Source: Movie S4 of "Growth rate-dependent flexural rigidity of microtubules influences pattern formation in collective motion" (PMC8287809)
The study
The authors measure the flexural rigidity (bending stiffness) of single microtubules in vitro from images of their shape, and ask whether it depends on the conditions in which they were grown. Tubulin is purified from pig brain; no cells are present.

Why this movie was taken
It is one of four examples, from microtubules grown in 20, 30, 50 or 100 μM tubulin; this is 100 μM. A biotinylated, Alexa Fluor 488-labelled seed was elongated, and the microtubule was stabilised with paclitaxel and attached through biotin–streptavidin to a gold stripe on a SiO2 substrate. It is tethered at one end; the segment to the right of the stripe is free in buffer. The microtubule is orange-red and the gold stripe light orange. No motor proteins or flow are described for this assay. Single-panel epifluorescence view, 100× objective, 100 ms exposure, stated 2.5 frames per second and 15× playback. Printed clock 00:00 to 01:00, probably min:s; the 241 frames do not match 2.5 frames per second over one minute, so frame spacing is uncertain. Scale bar 5 μm.

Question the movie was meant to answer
How do the shape and position of the free segment behave over time, and by how much do they vary?

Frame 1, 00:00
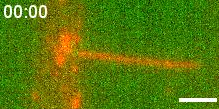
The system is a single microtubule: a hollow tube about 25 nm across, built from αβ-tubulin dimers that bind head to tail into protofilaments, which join side by side. In cells its stiffness helps it bear load and serve as a motor track. Here paclitaxel stabilises the lattice against disassembly, and biotin–streptavidin bonds hold the seed on the gold stripe, leaving a cantilever in buffer. With no motors or flow described, solvent collisions should be the main source of bending, opposed by lattice elasticity and slowed by drag. The spread of shapes over time therefore reports stiffness, and comparison across tubulin concentrations asks whether growth conditions leave a mechanical imprint, perhaps through protofilament number or lattice defects.

The free segment now extends about 16 µm from the stripe edge and is nearly straight, with only a slight bow that flattens its slope toward the tip, as expected for a polymer far shorter than its persistence length. For persistence lengths of 1–5 mm, as reported elsewhere (PMC8866476), I would expect in-plane tip excursions of roughly 0.5–1.2 µm r.m.s. from a rigid clamp. One frame cannot separate a momentary thermal bend from built-in curvature or clamp angle. A faint stretch about 1.5 µm long, richer in Alexa Fluor 488, joins the base of the shaft inside the gold edge and is probably the seed; only this part carries biotin, so the elongated lattice is held only through it. The brighter patches on the stripe lack that label and are probably other bound tubulin.

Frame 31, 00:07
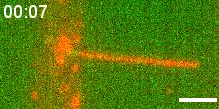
The microtubule is swinging back and forth as solvent collisions load and unload its lattice. Its free tip sweeps about 2.7 µm toward the small speck by the end of 00:01, when the base-to-tip line lies about 15° toward it and the shaft is almost straight. It then reverses by about 4 µm into 00:03, fluctuates over roughly 1.5 µm on that far side until 00:07, and ends almost where it began. This reversal without net drift fits thermal motion; slow flow would more likely hold it to one side.

The base stays in place but does not keep its direction: the first 5 µm beyond the gold turn from about 13° toward the speck to about 5°. Some of that is bending within those micrometres, but a rigid clamp should show less turning, so the seed's attachment may yield slightly. A persistence length taken from tip spread alone could then come out too low.

Simple drag theory predicts that such a segment relaxes in about one to three seconds, which fits the brief persistence of these swings.

Length and the bright spot along the shaft stay nearly constant, so paclitaxel is holding the lattice. The faint tip at 00:00 was therefore motion or defocus.

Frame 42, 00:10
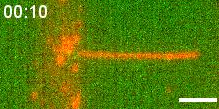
The microtubule keeps fluctuating thermally, and it reverses its bend quickly. The free tip dips about 0.9 µm toward the speck just after 00:07, wavers there through 00:08, and then swings about 2 µm away by 00:09. It returns 1.4 µm in a single frame within that second, then swings 1.3 µm out again by 00:10. These jumps are not faster than drag allows: a polymer with a relaxation time near a second still moves by a large part of its range in a fraction of that time. The uncertain frame spacing limits how well this tests drag or stiffness.

The shaft tends to be straighter when the tip lies toward the speck and forms a smooth, shallow bow when it lies away, as the lowest bending mode of a cantilever would. The match is loose, though: during 00:08 the shaft is bowed by about 0.35 µm even with its tip on the speck side, so faster modes also contribute. No kink suggests a local lattice break. The base stays in place, but its slope flattens by several degrees on the outward swings, so slight turning at the streptavidin-bound seed remains possible and would make the lattice seem softer than it is. Length is unchanged.

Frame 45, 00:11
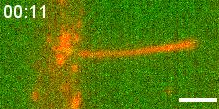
The microtubule keeps fluctuating thermally, and its free tip moves about 1.5 µm farther from the speck. It shifts slightly, nearly pauses, then covers about 1.1 µm in the last step, which is under half a second by the clock. That uneven pace fits random solvent kicks better than steady flow.

This swing is mostly what a bending cantilever would show. The bow roughly doubles, from about 0.2 to 0.4 µm, although it passes through a deeper state on the way. The first few micrometres beyond the gold tilt by about 3° over the whole swing, and most of that comes in the last step. Bending close to the base would supply about 2.5°, so this swing alone does not require turning at the streptavidin-bound seed. If the seed does turn, counting that tilt as bending would underestimate lattice stiffness.

The end looks fainter and slightly shorter, but the bright spot along the shaft keeps its place, so motion blur or defocus is more likely than tubulin loss.

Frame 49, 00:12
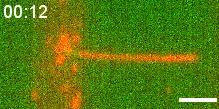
The free segment relaxes from its large deflection and swings about 1.9 µm back toward the speck, as elastic recoil and fresh solvent kicks would produce. The inner half moves first. Between its base and middle it dips toward the speck while the tip hardly moves, so the bow deepens briefly from about 0.4 to almost 0.8 µm. The tip then follows unevenly, with more than half its travel in the last step, leaving a shallow bow. An inner part leading the tip is not a rigid rod swinging on its anchor; it probably reflects a faster, higher bending mode, perhaps with some turning at the seed.

The tilt near the gold reverses by about 4° in the first step, which bending near the base could also produce, and there is no sign of lasting loosening.

The remaining slight bow has the same sense as before, hinting at built-in curvature that stiffness estimates should subtract. The end is distinct again at full length, arguing against tubulin loss.

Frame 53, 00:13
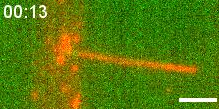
Solvent collisions carry the free segment farther toward the speck, so its tip gains about another 1.6 µm in roughly a second. Half of that comes in the first step. The tip then nearly stalls before resuming with a final step of about 0.5 µm, an uneven pace that fits random kicks better than steady flow.

The inner-first sequence seen last time returns. Just before 00:13 the region between base and middle dips, briefly deepening the bow while the tip moves little; the tip then swings down and the bow relaxes. This again suggests a short-lived higher bending mode rather than a rigid rod pivoting, although the slope near the gold also steepens by a few degrees, so some anchor compliance remains possible.

The shaft ends inclined toward the speck and nearly straight. Its attachment direction probably points that way. The recurring bow could therefore combine built-in curvature with thermal bending away from that direction; only the time-averaged shape can separate them. Length is unchanged, so the lattice remains stable.

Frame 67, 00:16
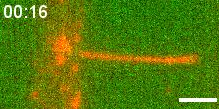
The microtubule keeps fluctuating thermally about a lattice that does not soften or shorten. Its tip first gains about 0.4 µm toward the speck by the end of 00:13, then reverses repeatedly over roughly 1 µm through 00:14 and 00:15, including a jump of 1.3 µm away in a single frame and a return of about 1.2 µm in the next half second. It finally swings about 1.9 µm away during 00:16. The outer end now turns slightly away from the speck, and the bow is restored.

During 00:15 the bow falls from almost 0.6 to about 0.1 µm in one frame while the tip moves only about 0.3 µm, so the middle rather than the end has moved. A second bending mode is a good explanation: it should relax about 40 times faster than the first, so it can change completely between frames, yet a 100 ms exposure averages away only part of it. The slope beside the gold also flattens by a few degrees, so slight turning at the seed may add to it.

The shaft repeatedly straightens but reverses its bow only slightly and briefly, which supports some built-in curvature.

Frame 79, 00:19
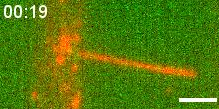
Thermal kicks put the free segment into very different shapes within about two seconds, so more than one kind of motion must be active. Early in 00:17 and midway through 00:18 the tip sits at almost the same place, yet the shaft's bow is about 0.9 µm the first time, the deepest so far, and about 0.25 µm the second. The deep bow is spread along the whole shaft and is gone one frame later as the tip jumps 1.4 µm toward the speck. A fast, higher bending mode added to the lowest one is the likeliest cause, because nothing slower would vanish so quickly. The base also points about 9° toward the speck the first time and about 4° the second, so the attachment may turn too.

The shaft is nearly straight twice, around 00:18 and at 00:19, inclined by about 4° and then 10°. The tip reaches the second position by swinging 1.8 µm toward the speck in a single frame at the end.

A straight shaft at two angles suggests slight rotation at the streptavidin-bound seed, or bending hidden at the gold edge, although fast modes blur that reading for any one pair of views. Tip spread is therefore a poor measure of stiffness here; curvature along the shaft would report it better. Length stays constant, so the lattice is intact.

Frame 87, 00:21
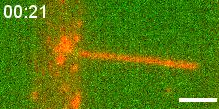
The free segment stays almost straight while solvent kicks carry it through a wide range of angles, so turning at the base probably contributes alongside lattice bending. From a shallow bow just after 00:19, its tip gains about 1 µm toward the speck, lingers there through 00:20, then swings back about 2 µm by 00:21, just over half of it in one frame. The shaft is inclined about 14° in 00:20 and about 6–7° now, and the first micrometres beyond the gold turn by roughly as much as the whole shaft. A rigid clamp should make the shaft's bow change by about 0.35 µm over this swing, but fast modes scatter the bow by 0.1–0.2 µm between frames, so this swing favours rotation at the seed, or bending hidden at the gold edge, without proving it.

Late in 00:20 the outer part turns slightly toward the speck, a reversed bow of almost 0.3 µm. Reversed bows are thus possible but rare and shallow, so built-in curvature could still bias the average. The brief hold fits a relaxation time near a second, and the unchanged length shows an intact lattice.

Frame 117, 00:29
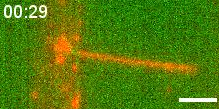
The free segment keeps bending and probably also turning slightly at its anchor, and it spends much of this interval on the side away from the speck. By 00:22 the tip swings about 1.9 µm away and the shaft bows by about 0.5 µm. The curvature is strongest toward the base, as the lowest mode of a cantilever would give, and it relaxes without leaving a kink.

From 00:22 to 00:27 the tip wanders over about 2 µm without settling, going as far toward the speck as in 00:23 and reaching its farthest point away, with another 0.5 µm bow, at 00:25. In 00:27 it jumps 1.4 µm toward the speck in a single frame, and the shaft then bows slightly the opposite way, by about 0.25 µm. It recovers about 1 µm in 00:28 and swings back by 00:29. These are repeated short excursions rather than long holds, so they do not conflict with a relaxation time near a second.

Nearly straight shapes at about 4° in 00:26 and 8° at 00:29 again leave room for slight compliance at the streptavidin-bound seed. Length is unchanged, so the lattice remains stable.

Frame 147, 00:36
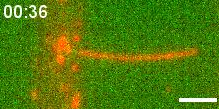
Lattice bending shows most clearly at the end of this interval, with solvent kicks still the likely drive. The tip first swings about 1.2 µm away from the speck in one frame, drops back about 1.4 µm toward it at 00:30, moves 1.8 µm away by 00:31, and returns about 2 µm by 00:32. It then varies over less than 1 µm for most of 00:34 and 00:35, before swinging about 2.2 µm away in 00:36. In that last swing the bow deepens from near zero to 0.8 µm while the base keeps pointing roughly 7° toward the speck. The lowest mode of a clamped beam would add only about 0.4 µm of bow, so a higher mode probably adds the rest; base rotation is not required here.

During 00:32 the outer part fans out to about 3 µm wide, three times its usual blurred width, and looks more than 1 µm short, then bends briefly toward the speck by about 0.3 µm. The inner shaft stays sharp, and full length returns by 00:34, so the end was whipping within an exposure or leaving the focal plane, not losing tubulin. Such frames hide the fastest motion from any shape measurement. The reversed bow again stays much shallower than the usual one, hinting at built-in curvature.

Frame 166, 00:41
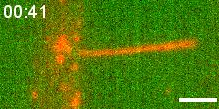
The microtubule is now probably swinging as much by rotation at its anchor as by lattice bending. The tip moves toward the speck by about 2.2, 0.8 and 0.7 µm, then reverses from 00:39 to 00:41 by about 2.1, 0.7 and 1.9 µm. That return of nearly 5 µm is the widest described so far. The shaft is almost straight at both extremes, inclined about 13° toward the speck and then 5° away. A rigid clamp should change the bow by roughly 0.75 µm; I see only 0.1–0.2 µm.

The tip also ends about 1 µm farther from the speck than at 00:36, yet the bow is much shallower and the base no longer points toward the speck. My view that bending dominated the earlier interval does not extend to this one. Slight turning at the streptavidin-bound end, or bending hidden at the gold edge, is likely. Random kicks remain sufficient as the drive, since the motion reverses. The constant length and bright spot show an intact lattice; the broad outer end late in 00:39 is probably motion or defocus.

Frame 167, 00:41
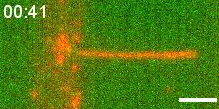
The free segment swings back from its far extreme, probably because solvent kicks combine with an elastic pull from the lattice and a slightly yielding anchor. Within the same clock second the tip moves about 1.5 µm toward the speck, and the line from base to tip turns from roughly 5° away to about 1° toward it.

The first few micrometres beyond the gold also tilt by an estimated 4°, while the shallow bow stays near 0.2–0.25 µm. A rigidly clamped beam should have lost about that much bow over this swing. The near-constant shape therefore supports slight turning at the streptavidin-bound end, or bending hidden at the gold edge, although the expected difference is close to the measurement error.

The quick return hints that the attachment resists rotation like a soft spring rather than acting as a free hinge, but one reversal could be chance. The surviving bow again fits modest built-in curvature, and the unchanged length shows that the lattice remains stable.

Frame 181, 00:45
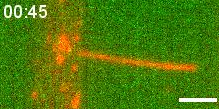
Random solvent kicks drive the free segment through one large outward swing and return, with lattice bending and probable turning at its anchor both involved. The tip first dips about 1 µm toward the speck, then jumps back out and climbs unevenly to its farthest point so far, about 8° away from the base line in 00:43. That is about 3 µm from the dip. It then swings back about 4 µm, passing the base line's level in 00:44 and reaching about 7° toward the speck by 00:45.

During the first 3 µm of the return the bow falls from about 0.5 µm to nearly zero, close to the loss expected of a clamped beam. In the last step the usual bow returns at about 0.3 µm while the slope beside the gold steepens by an estimated 6°. Rotation at the seed could do this, but so could a fast higher mode, since the middle of the shaft dips toward the speck.

The return from a wide excursion to the opposite side within two seconds fits an elastic pull overshooting by chance under random kicks; drag is far too strong for real inertial overshoot. The middle of the shaft dims in a single frame of 00:43 and recovers, so defocus is likelier than lattice damage. Its length is unchanged.

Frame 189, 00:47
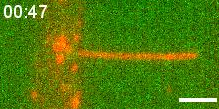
The free segment makes a swing far from the speck and recoils, and at its peak the motion is mainly lattice bending. After leaving the speck side, the tip moves about 4 µm away by 00:46 in uneven steps, reaching roughly 7° away from the base line, about as far as it did at 00:43. It then returns about 2.1 µm in roughly half a second and only another 0.2 µm by 00:47.

In the last 1.6 µm outward, the bow deepens by more than 0.5 µm to about 0.85 µm, mostly through curvature in the inner half. It loses about 0.7 µm on the return. The direction of both changes fits a clamped cantilever's lowest mode, but that mode alone would change the bow by only about 0.3–0.4 µm, so a higher mode probably adds to it. The fast-then-slow recoil fits elastic relaxation within about a second. Just before the peak the tip gains 0.4 µm outward while the bow shallows, another sign that faster modes, and perhaps anchor rotation, ride on the slow swing.

A bow of about 0.25 µm remains, again fitting built-in curvature. The briefly broad end in 00:45 sharpens at full length, so motion is likelier than tubulin loss.

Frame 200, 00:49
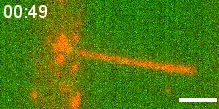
Solvent kicks now produce the fastest swings of the movie so far, and the lattice and its anchor probably both yield. The tip first moves about 1.6 µm toward the speck within 00:47 as the bow falls from about 0.25 µm to slightly reversed, close to a clamped cantilever's response. It then backs away in uneven steps totalling about 1.9 µm, and the bow returns to about 0.35 µm in 00:48.

At 00:49 the tip drops about 2.9 µm toward the speck in a single frame, springs back about 2 µm in the next, and after another short retreat drops about 2 µm again. The first jump is roughly four times the usual movement between frames. Chance kicks can do this rarely; uneven frame timing or a brief slip at the seed are alternatives. In the first jump the bow falls by about 0.3 µm, less than the 0.5 µm a clamp predicts, while the slope beside the gold steepens by about 7°. Turning at the streptavidin-bound seed, or bending hidden at the gold edge, probably helps, although fast modes scatter the bow by a similar amount.

The end broadens during the rebound, as fast motion would produce. The shaft returns to its usual range of positions with near-constant length, so neither the anchor nor the lattice has lastingly given way.

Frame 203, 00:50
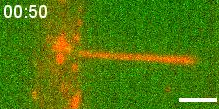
Solvent kicks drive the free segment back away from the speck, and anchor turning may contribute to this return. The tip moves about 0.6 µm, then a further 0.6 µm or so, and then barely shifts. A clamped cantilever should gain roughly 0.2 µm of bow over this 1.3 µm swing. Instead the bow falls slightly, from about 0.17 µm to below 0.1, while the slope beside the gold flattens by about 5°. That favours slight rotation at the streptavidin-bound seed or bending hidden at the gold edge, but the expected difference is no larger than the scatter that fast bending modes and measurement error produce.

Partway through 00:50, the outer end fans out to about 2 µm, twice its usual imaged width, while the inner shaft and the speck remain distinct. The end therefore probably whips sideways within one exposure or leaves the focal plane, rather than the whole field defocusing. Such blur would hide the fastest motions from a shape-based stiffness measurement. The tip quickly sharpens at full length, so the paclitaxel-stabilised lattice remains intact.

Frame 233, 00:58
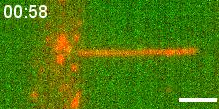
Solvent kicks keep the free segment wandering, quietly at first and then in larger swings. From 00:50 to 00:55 its tip stays on the speck side and varies by only about 0.4 µm r.m.s., far less than before. Such a lull can happen by chance, since only a handful of relaxation times pass. During 00:55 the tip then jumps about 1.4 µm toward the speck in one frame, where the base-to-tip line lies about 7° toward it. It swings 2.4 µm away by early 00:56, moves back about 1.5 µm toward the speck later in that second, and recovers in uneven steps to end about 1° away at 00:58.

The shaft is nearly straight at 00:55 and carries only about 0.1 µm of bow at 00:58. A clamped beam should gain roughly 0.3–0.4 µm over that 2.2 µm difference, so turning at the streptavidin-bound seed, or bending hidden at the gold edge, again may contribute, within the scatter of the faster modes.

The bright spot stays in place and the length changes little, so paclitaxel still holds the lattice intact. The return to small motion after the fast swings at 00:49 gives no sign of progressive loosening at the anchor.

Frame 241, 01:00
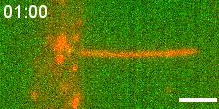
Solvent collisions keep bending the free segment to the end of the minute. Its tip moves about 0.4 µm toward the speck, 0.9 away, 1.3 back toward it, pauses in 00:59, then swings 1.1 µm away and 0.4 back. The bow deepens to roughly 0.4–0.6 µm on each outward swing and shallows to 0.1–0.2 µm on the return.

The tip finishes near its 00:58 position, yet the bow is about 0.35 µm instead of 0.1 and the base tilts a few degrees more toward the speck. One clamped bending mode cannot give both shapes, so a fast higher mode, anchor turning or slight rolling of a curved shaft probably contributes.

Across the movie the tip ranges over about 6.4 µm, with an r.m.s. spread near 1.15 µm and a memory of about a second by the clock. Its mean position shifts little compared with that spread. The variance of position grows roughly as the square of distance from the gold, not the cube expected of a rigid clamp there, so the base itself yields: equivalent to about 3° r.m.s. of turning, or to a clamp some 3 µm inside the stripe. The bow favours one side and length falls by at most about 2%: thermal motion of an intact, probably slightly curved microtubule. Any effect of growth at 100 µM needs comparison with many microtubules from the other concentrations.

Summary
A single microtubule, built from tubulin dimers and stabilised with paclitaxel, is held by a biotinylated seed on gold, leaving about 16 µm free in buffer. Solvent collisions probably bend it, lattice elasticity restores it and drag slows the return. Its tip comes closest to the speck already at 00:01, about 15° toward it, then swings back about 4 µm by 00:03. Around 00:20 and 00:38 the shaft again leans about 14° toward the speck, almost straight. At 00:17, 00:36 and 00:46 it bows by 0.8–0.9 µm, and at least the first of these bows vanishes within a frame. The return from 00:38 to 00:41 covers about 5 µm with little change of bow. The tip reaches its farthest points from the speck, 7–8°, at 00:43 and 00:46. At 00:49 it jumps 2.9 µm in one frame and rebounds; a quiet spell follows until 00:55. No sustained one-way motion appears. The bright spot keeps its place, and apparent length falls smoothly by only about 0.35 µm over the minute. That is near the resolution limit and could be bleaching, focus or slow end loss; the lattice does not break.

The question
The free segment fluctuates about an inclined, slightly bowed mean shape, with its base pointing about 7° toward the speck. Over all 241 frames the base-to-tip line ranges from about 15° toward the speck to 8° away, so the tip covers about 6.4 µm. The r.m.s. tip spread is about 1.15 µm (0.95–1.3), close to Gaussian. The bow averages 0.21 µm and ranges from about −0.3 to 0.9 µm. Tip position loses its memory in about a second by the clock, or nearly two if frames were taken at 2.5 per second; most of the remaining bow variation renews between frames. A rigid clamp at the gold edge would give a persistence length near 1 mm, but allowing motion at the base gives roughly 1.6–1.9 mm, so the value depends on the anchor. The companion movies at 20, 30 and 50 µM, with shorter microtubules, give no steady trend with concentration, and one microtubule per condition cannot show whether growth at 100 µM matters.

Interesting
1. The bow has the same sense in about 86% of frames, and reversals beyond 0.1 µm occur in only 15 of 241. Its average corresponds to a radius of roughly 140 µm. The lattice is probably intrinsically curved, perhaps through defects or uneven protofilaments. Moderate to high confidence; steady bias from flow or attachment is less likely because the companion microtubules bow either way or hardly at all. Test by imaging the same microtubule's lattice by electron microscopy.

2. The variance of position grows as about the 2.1 power of distance from the gold, where a rigid clamp predicts the cube. The seed seems to turn by about 3° r.m.s., or lattice inside the gold edge bends unseen; the visible seed is only about 1.5 µm long, so both may act. Moderate confidence in base yielding, low in its cause. Single pairs of frames cannot show it reliably, since fast bending modes scatter the bow by 0.1–0.2 µm. Test by varying biotin density or seed length and comparing tip-spread with curvature-based stiffness.

3. A brighter spot stays about 12 µm from the gold edge as the shaft moves. It could be a label-rich patch, an end-to-end joining site or bound tubulin. It travels with the shaft, but its identity is unknown. Test with two-colour tubulin and electron microscopy, checking whether local curvature differs there.

